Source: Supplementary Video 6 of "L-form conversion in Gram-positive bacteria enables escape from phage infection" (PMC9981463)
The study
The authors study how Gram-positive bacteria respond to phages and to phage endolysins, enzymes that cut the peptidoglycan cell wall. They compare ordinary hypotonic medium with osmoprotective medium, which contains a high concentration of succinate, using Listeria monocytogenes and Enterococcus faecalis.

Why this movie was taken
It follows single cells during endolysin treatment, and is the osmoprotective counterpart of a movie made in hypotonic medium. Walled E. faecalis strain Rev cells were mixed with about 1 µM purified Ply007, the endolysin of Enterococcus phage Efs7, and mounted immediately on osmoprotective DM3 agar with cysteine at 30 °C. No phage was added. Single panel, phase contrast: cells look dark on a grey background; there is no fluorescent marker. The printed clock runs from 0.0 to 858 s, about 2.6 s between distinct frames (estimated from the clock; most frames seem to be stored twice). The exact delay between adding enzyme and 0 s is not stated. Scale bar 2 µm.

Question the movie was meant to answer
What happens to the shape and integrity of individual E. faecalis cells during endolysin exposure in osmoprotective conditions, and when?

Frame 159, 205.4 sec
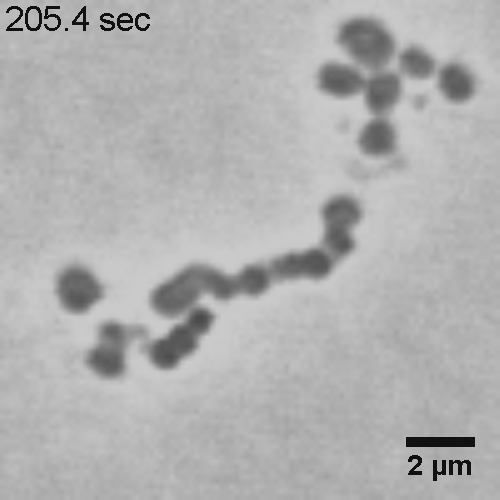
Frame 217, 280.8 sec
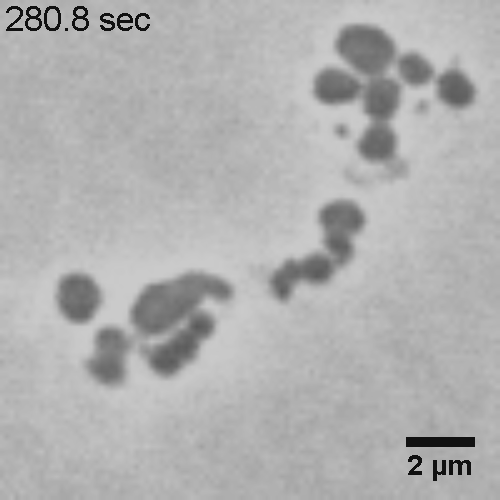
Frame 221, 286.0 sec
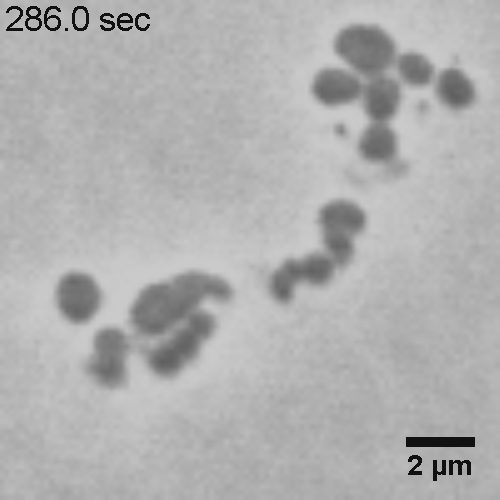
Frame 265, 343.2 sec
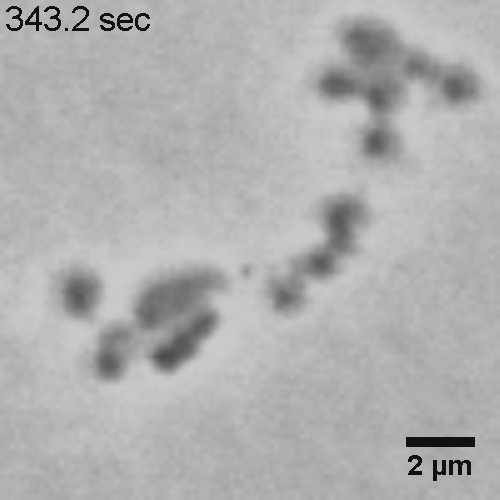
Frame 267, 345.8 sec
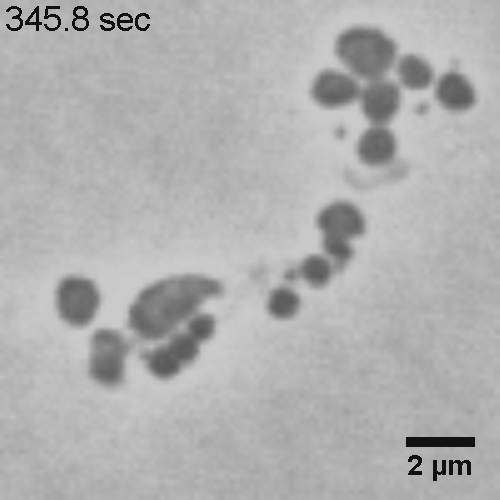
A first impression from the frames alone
One chain neighbour empties completely into another, giving a merged protoplast. Frames: the cell shrinks to a knob, then a tip continuous with the arch, and disappears into it between 247 and 252 s. The notes measured nearly constant summed area, which argues against lysis. Inference: the two cytoplasms became continuous across a chain junction, either through an unfinished septum or by membrane fusion after Ply007 cut the septal wall. Such a body could carry several chromosomes, a mixing route not mentioned in the background.

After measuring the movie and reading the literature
A bacterium empties into its chain neighbour
In one movie, while an enzyme strips the walls from a chain of Enterococcus, one cell shrinks over about three and a half minutes as the bulging cell beside it grows, and its last knob retracts into that neighbour, perhaps because the two had not finished dividing.

One event, in one movie, supports this finding, and the tests that would settle its mechanism (membrane and DNA labels, photobleaching one partner) cannot be run on phase contrast.

What is seen is clear. When endolysin opens a coccus wall in osmoprotective medium, the membrane-bound contents squeeze out. Here a round cell bulges at about 34 s and grows into an arch-shaped body. Its bilobed neighbour starts shrinking at about 35-45 s: the far lobe goes first, then the rounded remainder. Between 247.0 and 252.2 s the last knob becomes a tip continuous with the arch and is gone, leaving a gap and no ghost. Across that step the areas add up: 2.32 plus 0.35 µm² before, 2.67 after.

The best added test is growth with and without a donor. The arch gains 4.76 x10^-3 µm²/s while the neighbour is present and 0.39 after it has gone; a lone wall-deficient sphere in the same field stays at 1.18-1.26 µm². Independent swelling is therefore unlikely to be the main cause. Two results limit the claim. The summed area is not constant: it rises slowly, so about a quarter of the gain is unmatched, and the arch pales, consistent with some water uptake. And the frame-by-frame opposition of the two areas came mostly from the shared cut line, so I dropped it.

Why the contents could cross is inferred. Before the bulge the neck was 0.61 µm wide, wider than four of four clearly constricted junctions in the chain (0.14-0.43 µm), which suggests unfinished division. A lone bilobed cell also drained one lobe into the other. Against this, the bulging cell's other neck was similar yet separated without transfer, so one of two such necks transferred; and by eye two of four bilobed cells drained. I put an incomplete septum at about 65% and fusion across a cut septum at about 25%. "Two cytoplasms joined" is likely; "two finished cells fused" and "several chromosomes" are untested.

None of four other movies repeats it; three cannot test it, and in the hypotonic movie two of three pairs lysed together. The source paper prints this field in Fig. 3j without marking the event and describes extrusion from single cells. Induced L-form fusion is known in another organism (PMC9430406). What remains new is one chain neighbour draining through another's wound: a modest extension of known extrusion.

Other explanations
1. Membrane fusion across a completed septum cut by Ply007. FOR: A|D is a real constriction and D has its own mid-cell constriction, so A|D may be the older site; A|triplet, a similar neck, was apparently closed; wall-less cells can be fused (PMC9430406). AGAINST: D shrinks almost as soon as A bulges; in that paper fusion was induced by PEG, centrifugation or lipopeptides. Not excluded. About 25%.
2. D leaks or shrinks while A independently swells. FOR: A pales, the sum rises, and cut-independent residuals show little coupling, so some water uptake is likely. AGAINST: A's growth falls about twelvefold when D is gone, bodies without a shrinking neighbour hardly grow, D stays dark and retracts into A with no ghost. About 6% as the main cause.
3. An intact small D slides over or under A. FOR: no z-stack. AGAINST: gradual loss over about 200 s, continuous tip, no separate dark body afterwards. About 3%.
4. Segmentation, drift or frame artefact. AGAINST: visible in raw frames; triplet control stable. About 1%.

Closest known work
Nearest opened: PMC9981463 (source, passages read): the same cells extrude cytosol through a wall lesion. Left as new: a second body in the chain draining through the first, 1 event.
PMC9430406 (opened, passages): wall-deficient L-forms fuse and mix cytoplasm and genomes, with viable products. Differs: other organism, induced by PEG, centrifugation or lipopeptides between unrelated L-forms, with labels proving mixing; here no label and chain neighbours during wall loss.
PMC5847170 (opened, passages): lytic enzymes promote L-form escape in Gram-positives; nucleoids seen leaving the wall. Differs: no transfer between neighbours in the passages read.
Not opened, abstract openings only: PMC6946640, PMC7264237, PMC7590531 (E. faecalis protoplast enlargement); PMC5542707, PMC10113225 (E. faecalis septum cleavage).
Ten searches found no matching report.

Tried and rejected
Detrended correlation of A and D: rejected as evidence; it nearly vanishes (0.06, -0.32, -0.30) with measures that avoid the shared neck cut. Neck darkness over time: no clear step, does not date an opening. Neck depth as predictor: 1 of 2 similar necks transferred. Volumes after D joined A: jump from 1.78 to 1.99 µm³ and become noisy, not used. Upper cluster as swelling control: largest bodies merge in the mask, so only the separate upper cells were used. Pairwise lysis in Video 5: 2 of 3, too few. Free watershed labels: unstable.

